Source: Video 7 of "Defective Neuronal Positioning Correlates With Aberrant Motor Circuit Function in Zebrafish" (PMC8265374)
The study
The authors ask whether the position of facial branchiomotor (FBM) neurons, hindbrain motor neurons that innervate jaw and gill muscles, matters for the circuit's output. They compare wildtype siblings with off-limits (frizzled3a) mutants, in which these neurons do not migrate out of their birthplace in rhombomere 4 (r4).

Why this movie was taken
It is the wildtype sibling recording, at 7 days post fertilization. Tg(zCREST1:GCaMP6s) makes branchiomotor neurons express the calcium sensor GCaMP6s (green, brighter when calcium rises). The larva was paralysed with injected α-bungarotoxin and mounted in agarose. Single panel, one confocal plane, dorsal view, anterior to the left; labels r2 to r6 mark rhombomeres. In wildtype, FBM neurons lie in r6 and trigeminal (nV) motor neurons in r2; how many nV neurons fall in the plane varies. Recorded at 2 frames per second for 5 min, played 12.5× faster. No clock or scale bar is seen in the frames supplied.

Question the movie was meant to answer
How does the calcium signal in the branchiomotor neurons behave over time in a wildtype larva?

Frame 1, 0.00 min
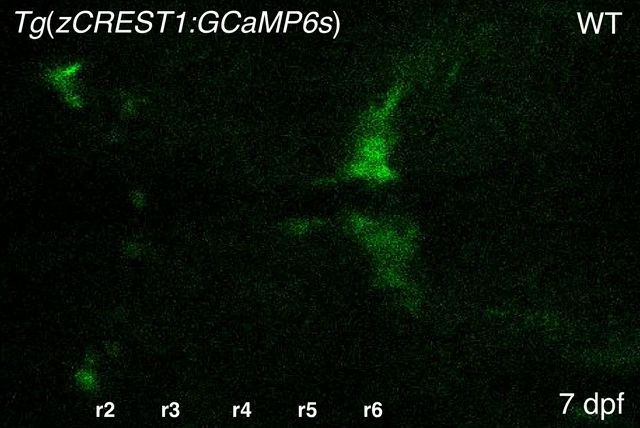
The facial branchiomotor (FBM) neurons form a paired motor pool in the hindbrain, one cluster on each side of the midline, and drive the jaw and gill-cover muscles used in feeding and breathing. In wildtype they are born in r4 and migrate to r6, leaving axons that run back to exit at r4; trigeminal (nV) neurons in r2 serve other jaw muscles. Upstream premotor circuits normally recruit these pools in rhythm. α-Bungarotoxin blocks acetylcholine receptors on muscle, so the motor neurons can still fire without moving the head, and GCaMP6s reports the calcium that enters as they do. The sensor decays slowly, so closely spaced bursts may fuse into one rise.

Both FBM clusters already sit in r6, showing that migration succeeded. One is clearly brighter than its partner, but a single frame cannot say whether it is more active, expresses more sensor or lies better in the plane. Thin signal reaching forward near the midline into r5 is probably FBM axons, or a few trailing cells. Around r2, small patches, brightest far laterally, are probably nV neurons or their processes, sparsely caught in this plane. The neurons may already be loaded with calcium here, so this frame cannot be taken as their resting level.

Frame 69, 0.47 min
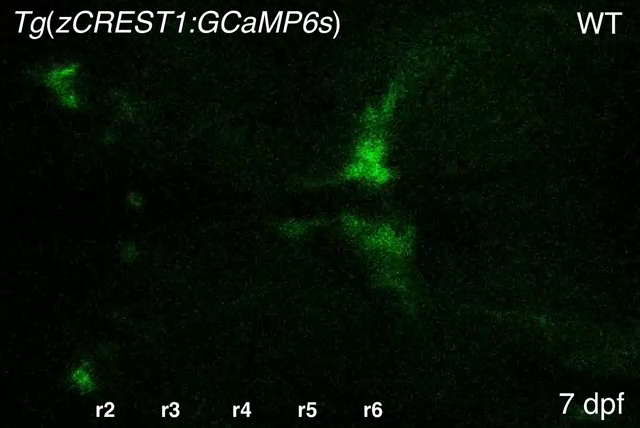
Both FBM pools fired together in this interval, probably because a shared premotor command recruited them. Their GCaMP6s signal first sank for about 6 s and stayed low until 0.26 min, so the first frame probably caught the tail of a previous burst, and this low state is the resting baseline.

The recruitment came in two stages. At 0.28 min the lateral parts of both pools and strands caudolateral to them brightened within about a second. The medial cells of both pools followed from about 0.33 min, more than doubled, stayed high from about 0.37 to 0.44 min and are fading by 0.47 min; the strands had dropped back well before that. This fits subgroups recruited in sequence, although calcium may also rise faster in thin neurites than in cell bodies. The r5 signal hardly rose in the lateral stage and flared with the medial cells, so it probably belongs to the medial subgroup.

Both far-lateral r2 patches (probably nV) joined at different moments: the one on the dimmer pool's side rose from 0.28 to 0.34 min, the other jumped at 0.40 min. Trigeminal neurons may therefore share some of the drive. The medial r2 cells barely changed, which argues against a whole-field brightness or focus change.

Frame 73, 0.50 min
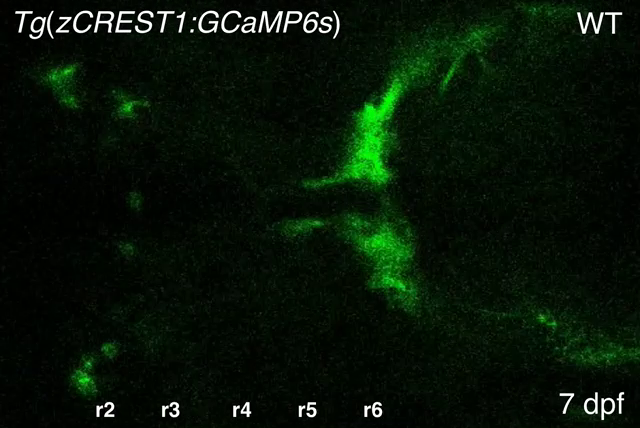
Both FBM pools probably fired a second burst before calcium from the first had cleared. Their GCaMP6s signal jumped within about a second, only some 4 s after the last high plateau, fast enough for a volley of spikes. Lateral cells and neurites about doubled on both sides, while the medial cells, still loaded from the first burst, gained proportionally less. This supports the idea that pool subgroups are recruited differently, and the r5 processes brightened again with their pools.

The drive also reaches beyond r6. Small r2 patches, probably nV neurons, lit up on both sides, and the caudolateral strands reappeared. Those strands may be vagal motor neurons or their processes, because the zCREST1 enhancer also drives expression in vagal and some hindbrain efferent neurons (PMC5055392). One far-lateral r2 patch, on the dimmer pool's side, rose too, but the other stayed level, so trigeminal recruitment was selective. The medial r2 cells did not change, so a shift of the whole focal plane is unlikely to explain so many structures appearing at once.

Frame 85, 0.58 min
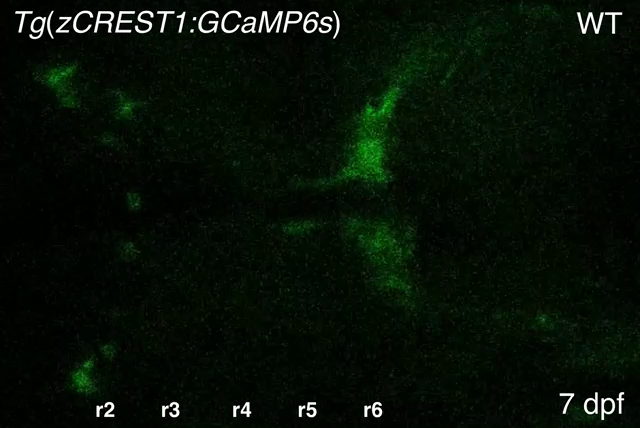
The FBM pools have stopped firing, or nearly so, and are clearing the calcium from the second burst. Their GCaMP6s signal held near its peak for about a second, then fell steadily on both sides over the next 4 s with no new jump. This fits a shared drive switching off, followed by calcium being pumped out of the cytoplasm or into stores, and the sensor slowly releasing its calcium.

The r5 processes and the lateral and caudolateral strands faded most completely, while the medial cells of the brighter pool stayed visible. Thin neurites probably clear calcium faster because they have more membrane per volume, though lower sensor content would also make them vanish first.

The far-lateral r2 patch that joined the burst dimmed along with FBM, as did the two small r2 patches and, more slightly, the far-lateral patch on the other side, so the trigeminal neurons are also clearing calcium. Only the medial r2 cells stayed steady, which shows that this is not general dimming and supports selective nV recruitment.

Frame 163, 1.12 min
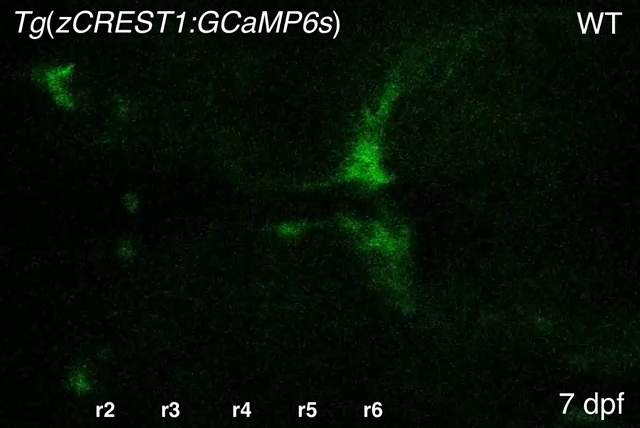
Both FBM pools were recruited in two further episodes, so the lull at 0.58 min was a pause between bursts and not the end of firing. GCaMP6s signal jumped again at about 0.65 min in lateral cells, medial cells and the caudolateral strands, then fell and stayed low until 0.94 min. The bursts are so far irregularly spaced, suggesting intermittent premotor drive rather than a steady rhythm.

The second episode again came in two stages. At 0.95 min the lateral parts of both pools and the caudolateral strands brightened while the medial cells barely moved. From 0.99 to about 1.10 min the medial cells of both pools climbed in several steps as the lateral signal sank back almost to rest. Because the medial cells kept loading while the lateral ones emptied, different subgroups, perhaps serving different muscles, probably receive partly separate commands. The r5 patch climbed with the medial cells.

The far-lateral r2 patch on the brighter pool's side, probably nV, rose at 0.65 min and again with the medial steps, while its counterpart stayed almost flat. Trigeminal drive may therefore be uneven, or unevenly sampled in this plane.

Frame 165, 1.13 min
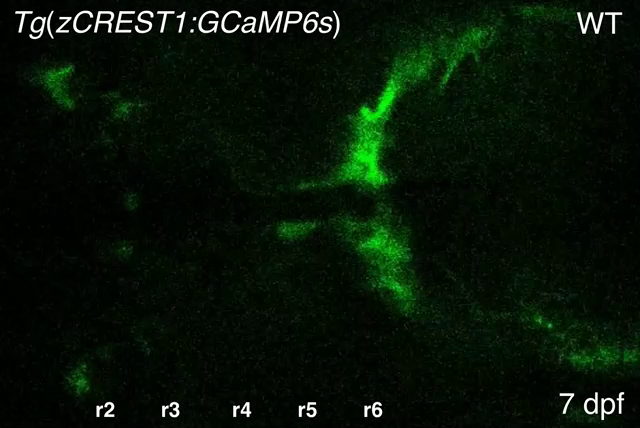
Both FBM pools fired a fresh, laterally weighted burst, probably a synchronous volley from a shared premotor command. Within about a second, GCaMP6s signal jumped in the lateral cells and neurites and reappeared in the caudolateral strands on both sides. The medial cells, already loaded with calcium, gained less. The r5 processes also brightened, which again links them to the pools.

This closely repeats the burst at 0.50 min, which also followed a medially weighted rise. The repeat strengthens the idea of two subgroups recruited in turn, but the order here is medial then lateral, so the lateral-then-medial sequence I described earlier is only part of the pattern.

Small r2 patches, probably nV, reappeared too, while the far-lateral r2 patches did not rise and one dimmed, so the drive again looks selective. A brief, repeatable focal shift could still exaggerate the sharp neurites and that quick dimming.

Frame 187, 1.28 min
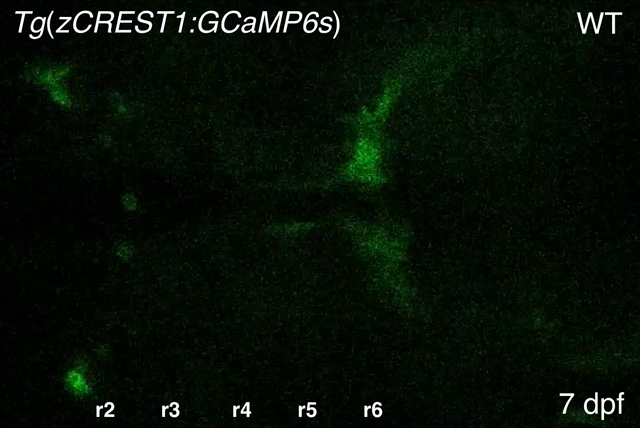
The FBM pools wind down from the burst, with only faint renewed firing on the way. Their GCaMP6s signal drops fastest in the first 3 s on both sides, as expected if the shared drive stopped and the neurons cleared calcium while the slow sensor relaxed. The fall is then interrupted at about 1.18 to 1.20 min and again near 1.22 to 1.24 min, when the medial cells of both pools and the r5 cell hold or rise slightly, so part of each pool probably fired a few more spikes. The caudolateral strands are nearly gone by 1.21 min, so these small recruitments did not include them.

The far-lateral r2 patch on the dimmer pool's side, probably nV, brightens in two steps at the same two moments, to nearly twice its level at 1.13 min, then decays, while its counterpart does not follow. The drive in this phase therefore probably favours trigeminal neurons and reaches FBM only weakly. The medial r2 cells show no matching step, so refocusing is an unlikely explanation for the patch.

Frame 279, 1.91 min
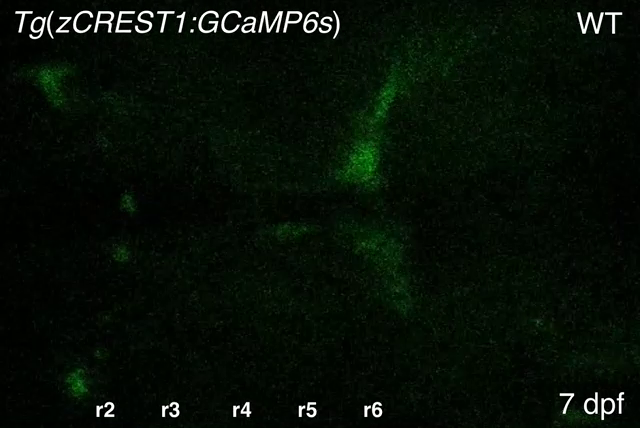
Both FBM pools spent most of this interval at rest, broken by one burst. Their GCaMP6s signal stayed low to 1.50 min, rose on both sides at 1.51 min, peaked near 1.57 min and was back at its earlier level by about 1.66 min, with no clear new rise by 1.91 min. The shared rise again suggests a common premotor command, and its quick reversal a short volley. About 23 s separate it from the strong burst at 1.13 min, which supports intermittent drive.

The lateral-then-medial order returned. Lateral cells and the caudolateral strands jumped first, at 1.51 min; the medial cells of both pools and the r5 patch then climbed in steps to 1.57 min, when the strands had nearly gone. Both far-lateral r2 patches, probably nV, joined the medial phase, the one on the brighter pool's side about doubling and its counterpart gaining less. The medial r2 cells barely changed, which argues against a general brightness change.

The medial cells of the brighter pool keep a similar glow during both lulls, so the persistence between bursts is probably largely resting sensor fluorescence.

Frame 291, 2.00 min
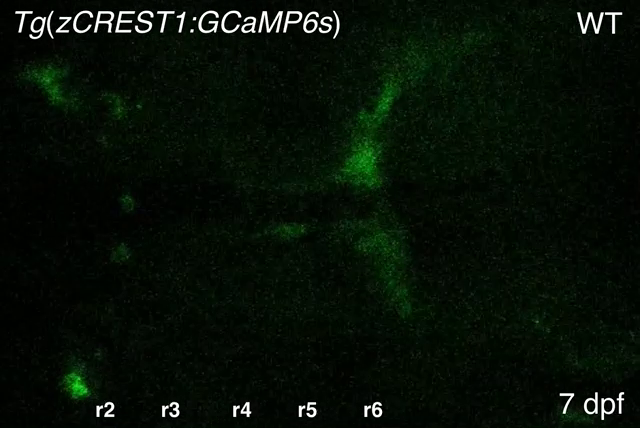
Both FBM pools were recruited again, but only weakly, about 24 s after the peak at 1.57 min. Their GCaMP6s signal rose modestly, within about a second at 1.97 min, in the medial cells, the lateral parts of the pools and the r5 patch, and held or eased slightly to 2.00 min. The caudolateral strands on the dimmer pool's side did not join. A rise this small suggests a few spikes or only part of each pool firing, consistent with intermittent premotor drive of varying strength.

The strongest response is trigeminal. The far-lateral r2 patch on the dimmer pool's side nearly doubled at the same moment, and a small patch appeared on the opposite side; both are probably nV neurons or processes. Trigeminal and facial pools may therefore share some input, with this command weighted toward nV. The medial r2 cells did not brighten, which argues against a focal shift as the main cause.

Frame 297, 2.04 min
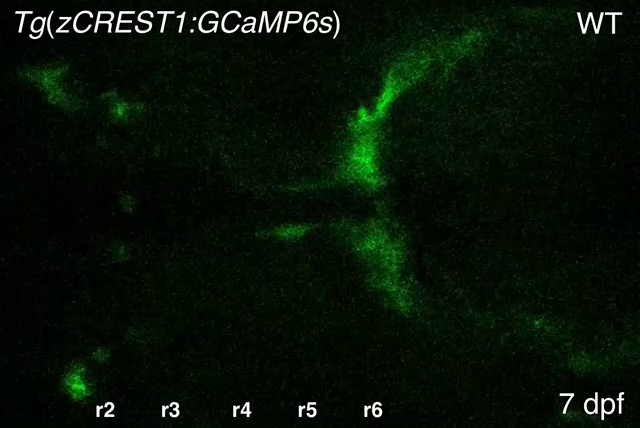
Both FBM pools fired a strong synchronous volley about 2 s after the weak recruitment at 1.97 min, so that rise was a prelude and not the whole event. Their GCaMP6s signal jumped within about a second in medial and lateral cells, neurites and caudolateral strands on both sides, held for roughly a second, then eased but stayed above its earlier level at 2.04 min. The early fall suggests a brief volley. As at 0.50 and 1.13 min, a laterally extended burst follows a smaller or more medial rise, so the premotor command may often come in two steps.

A thin process from the brighter pool lit up through r5 and seemed to bend laterally near r4, as expected of FBM axons. On the other side, the spindle-shaped r5 patch may instead be a trailing cell.

In r2, small lateral patches (probably nV) brightened on both sides. The far-lateral patch that had already loaded at 1.97 min rose a little further, its counterpart gained only slightly, and the medial cells stayed level. Trigeminal recruitment is therefore again selective, with the small patches joining the laterally extended burst most clearly.

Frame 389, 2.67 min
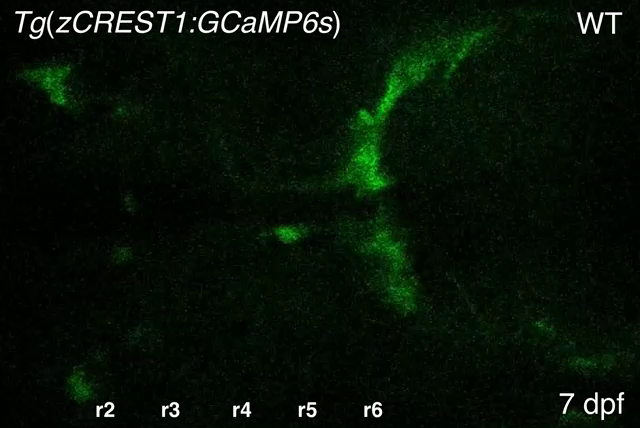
The two FBM subgroups took turns firing after a rest of about 20 s, in the clearest sign yet that they receive partly separate commands. GCaMP6s signal had fallen on both sides by 2.14 min and stayed low to 2.43 min. Lateral cells, neurites and caudolateral strands rose first, at 2.45 min. Within another second the medial cells of both pools about doubled, stepped up again at 2.51 min and stayed high for some 8 s in all, while the strands faded. The medial signal was already falling when, at 2.65 min, the lateral neurites and strands flared again; the medial cells gained little from this volley.

This lateral-medial-lateral sequence weakens my earlier alternative that thin neurites simply load calcium before cell bodies. The subgroups probably drive different muscles in alternating movements, though which ones cannot be told here.

With the medial flare, the r5 patch became a compact, very bright spot and held the same plateau, supporting a trailing cell body that shares the medial command. On the other side, the process bending laterally near r4 reappeared, as expected of FBM axons. The far-lateral r2 patch on the brighter pool's side, probably nV, also brightened gradually, while medial r2 cells did not.

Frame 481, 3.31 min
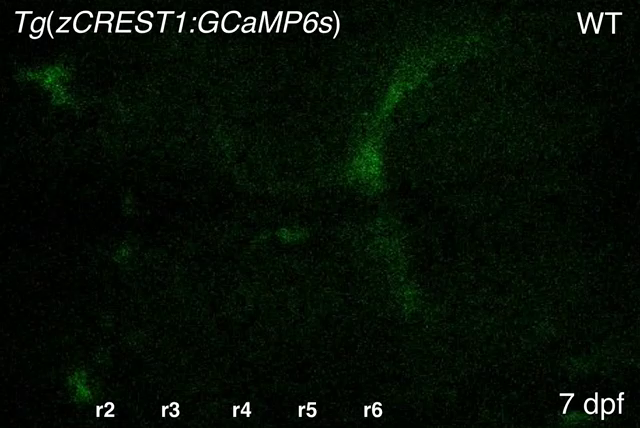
The FBM pools fired three short, weak bursts in a row and then returned to rest. After the lateral volley at 2.65 min their GCaMP6s signal rose slightly on both sides at 2.72 and 2.81 min and more strongly at 2.94 min, each rise falling back within a few seconds. The last had two stages, lateral parts at 2.94 min and medial cells at 2.97 min, and the r5 patch peaked with the medial cells, as expected of a trailing FBM neuron under medial command. The caudolateral strands on the dimmer pool's side hardly gained, so FBM cells can be recruited without them. Signal was low again by about 3.1 min, with no clear new rise through 3.31 min.

The trigeminal side responded more strongly. The far-lateral r2 patch on the dimmer pool's side, probably nV, flared at the same three moments, each time from calcium not yet cleared, so that its signal built to the highest level so far. Small r2 patches, clearest on the brighter pool's side, brightened with it, and the other far-lateral patch stayed raised. A shared command probably weighted toward nV drove this series, much as at 1.97 min. The medial r2 cells barely changed, which argues against a field-wide effect.

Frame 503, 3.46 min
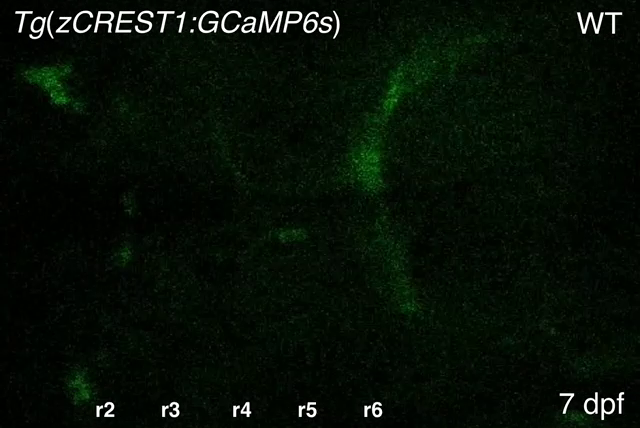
The FBM pools stay at rest for another 9 s, with no burst on either side of the midline, so nearly 30 s have now passed since the last volley near 2.97 min. Their signal varies only within its noise, including at 3.46 min. The premotor drive is therefore probably off or below the level that makes these neurons fire in bursts, although GCaMP6s may miss isolated spikes.

The steady glow of the brighter pool's medial cells, this long after a burst, supports resting sensor fluorescence over slow calcium clearance. The r5 patch remains dim and elongated, unlike its compact bright form during medial bursts. The thin process near r4, probably FBM axons, is intermittently just visible even at rest, so its appearance alone should not be read as firing.

In r2, the far-lateral patch on the brighter pool's side, probably nV, wavers and is slightly brighter by 3.46 min, while its counterpart and the medial r2 cells stay flat. Some trigeminal neurons may be starting to fire while FBM is still silent, though the rise is small.

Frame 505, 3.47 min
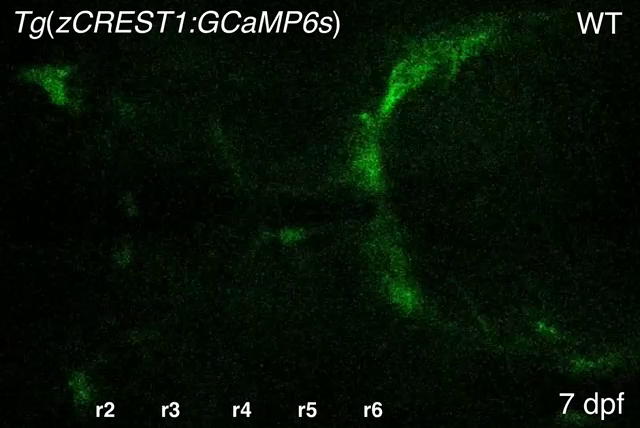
Both FBM pools are firing again, ending a lull of nearly 30 s since the volley near 2.97 min. GCaMP6s signal jumps within about a second in the lateral cells and neurites on both sides, and the caudolateral strands reappear beside the dimmer pool. Medial cells gain less, so this is another laterally weighted burst, probably a synchronous volley from a shared premotor command.

The pools were at resting level beforehand, so a strong lateral burst does not need a medial rise first, which weakens my two-step idea. The r5 patch gains only a little, in step with the medial cells, so it still fits a neuron under the medial command.

The far-lateral r2 patch on the brighter pool's side, probably nV, brightens further, continuing the small rise that began just before, while its counterpart and the medial r2 cells stay level. Trigeminal recruitment is again uneven. A knob on the brighter pool becomes distinct abruptly, but the steady medial r2 cells make a focal shift an unlikely cause of the whole rise.

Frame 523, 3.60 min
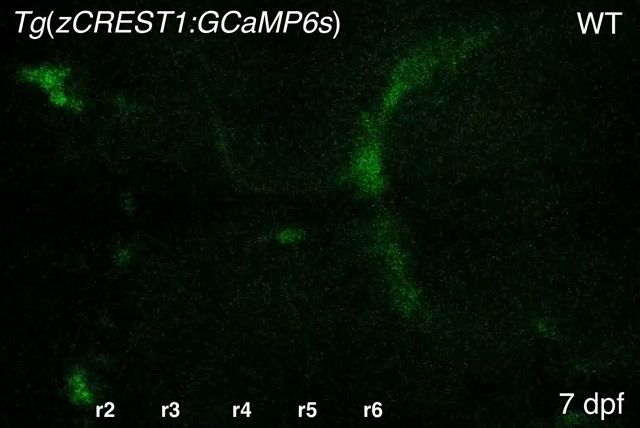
The lateral-then-medial handover plays out again in both FBM pools. Within about a second of the lateral volley, the medial cells brightened on both sides of the midline while lateral neurites and caudolateral strands were already fading. The medial GCaMP6s signal peaked at about 3.49 to 3.51 min and then declined, with a slight second rise in the lateral parts near 3.54 min before both pools approached rest by 3.60 min. The medial subgroup was probably recruited just after the lateral one, and the neurons were then left to clear calcium. The r5 patch reached its compact, brightest form with the medial cells and dimmed with them, again fitting a trailing neuron under medial command.

Both far-lateral r2 patches, probably nV, fired as FBM declined. The one on the dimmer pool's side nearly doubled by 3.55 min, starting with the slight FBM rise at 3.54 min, and the other climbed to a peak near 3.58 min. Trigeminal drive here therefore outlasts or follows the main FBM burst. The medial r2 cells stayed level, so a focal shift is an unlikely explanation.

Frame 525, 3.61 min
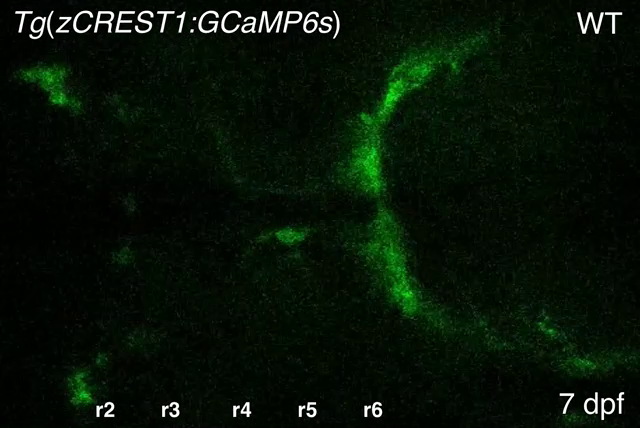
Both FBM pools fire another synchronous volley, strongest laterally, about 8 s after the one at 3.47 min, so the quiet after the last handover was only a short pause. Within about a second, GCaMP6s signal jumps in lateral cells and neurites on both sides, and the caudolateral strands reappear beside the dimmer pool. The medial cells of both pools rise clearly as well, so this volley recruits the two subgroups together. So abrupt a bilateral rise fits a shared premotor command.

The r5 patch brightens too and shows a tapering, spindle shape with a thin process toward r4, as expected of a trailing FBM neuron. Because the medial cells join this volley, its rise still fits medial command.

The far-lateral r2 patches, probably nV, were still loaded with calcium from their own recent rise. The one on the dimmer pool's side gains slightly and the other stays about level, so little new trigeminal recruitment can be read from this frame.

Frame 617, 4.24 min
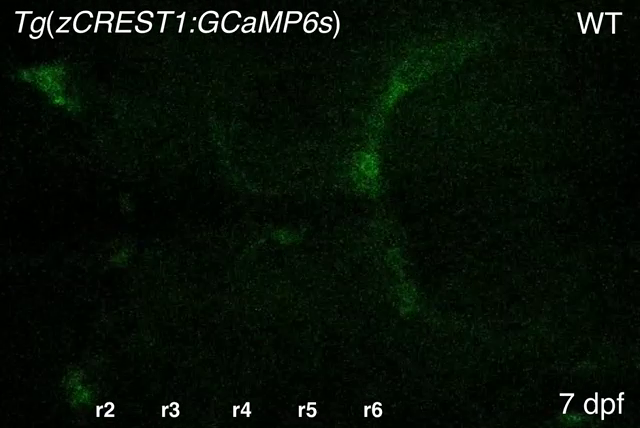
The FBM pools return to rest and stay there, in the longest pause so far: about 38 s since the last volley, against nearly 30 s before the one at 3.47 min. Their GCaMP6s signal had mostly collapsed by 3.71 min on both sides of the midline, and the caudolateral strands were almost gone. Little changed after that. The premotor drive has probably switched off or fallen below threshold, leaving the neurons to clear their calcium.

By 4.24 min a medial cell of the brighter pool shows as a ring, probably resting sensor in the cytoplasm around a darker nucleus, which fits baseline fluorescence more than firing. The r5 cell and the r4 process, probably FBM axons, remain faint.

One part of the trigeminal system does not rest. The far-lateral r2 patch on the brighter pool's side, probably nV, fell until about 3.79 min, rose slowly to about 4.1 min, dipped and is rising again at 4.24 min. Its counterpart fell and stayed flat, and the medial r2 cells barely changed. Some nV neurons therefore probably fire while FBM is silent, although slow tissue drift could contribute to such gradual changes.

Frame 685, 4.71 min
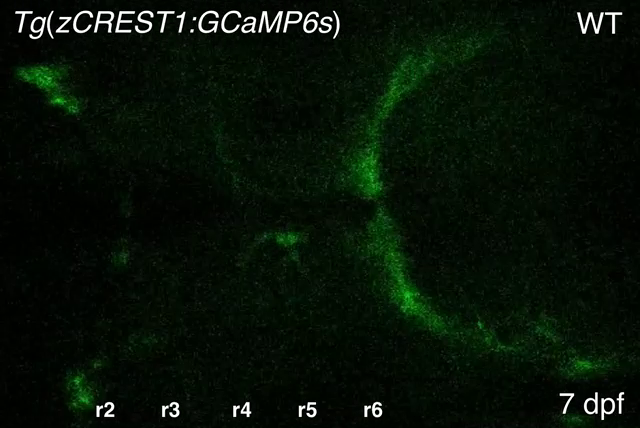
The FBM pools come out of their longest rest, about 49 s, in steps, as if premotor drive were returning weakly before a full volley. GCaMP6s signal rose at 4.43 to 4.44 min in the lateral parts of both pools and the caudolateral strands, and was down again by about 4.54 min. A second, slightly larger lateral rise followed at 4.57 to 4.58 min and faded within about 5 s. The medial cells hardly gained either time, so the lateral subgroup can be recruited almost alone.

At 4.71 min a strong burst fills the usually dimmer pool, its caudolateral strands and the medial cells of both pools, while the brighter pool's lateral arm has not yet risen. This need not mean unequal drive: the side that appears first here also appeared first at 0.63 and 4.43 min, as expected if the scan reaches it later within each frame and catches a burst that began midway. The r5 cell brightened with the medial cells and showed fine processes.

The far-lateral r2 patch on the dimmer pool's side, probably nV, jumped with the second rise, and its counterpart climbed from 4.62 to 4.69 min while FBM was fading. Medial r2 cells barely changed, which argues against general brightening.

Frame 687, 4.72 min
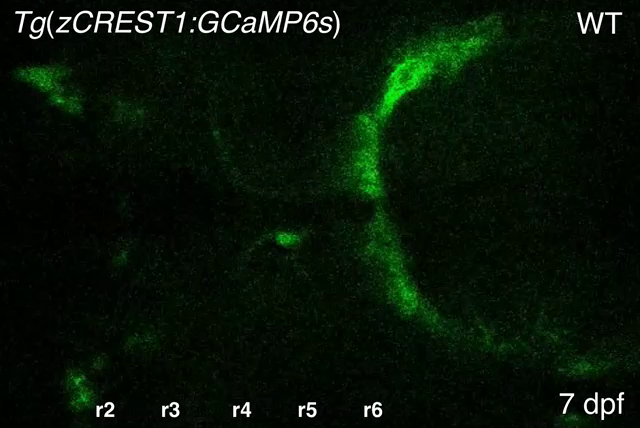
The burst now shows along the whole of the brighter FBM pool too. Within about a second, GCaMP6s signal more than doubles along that pool's lateral arm, strongest in cells partway out from the midline, while the opposite pool holds its level and only its caudolateral strands ease. The two sides were therefore probably recruited together: the frame before most likely caught the burst partway through its scan, and the lag between them is no longer than one frame. This restores the picture of a synchronous shared command.

One cell shows a bright ring around a darker centre, as expected of cytoplasmic sensor outside the nucleus, now with raised calcium. The r5 cell turns compact and brighter as the medial cells gain, while the lateral arm is still bright, so both subgroups are loaded at once.

A small r2 patch, probably nV, appears on the brighter pool's side, but the far-lateral and medial r2 patches do not rise clearly. Trigeminal recruitment is again selective.

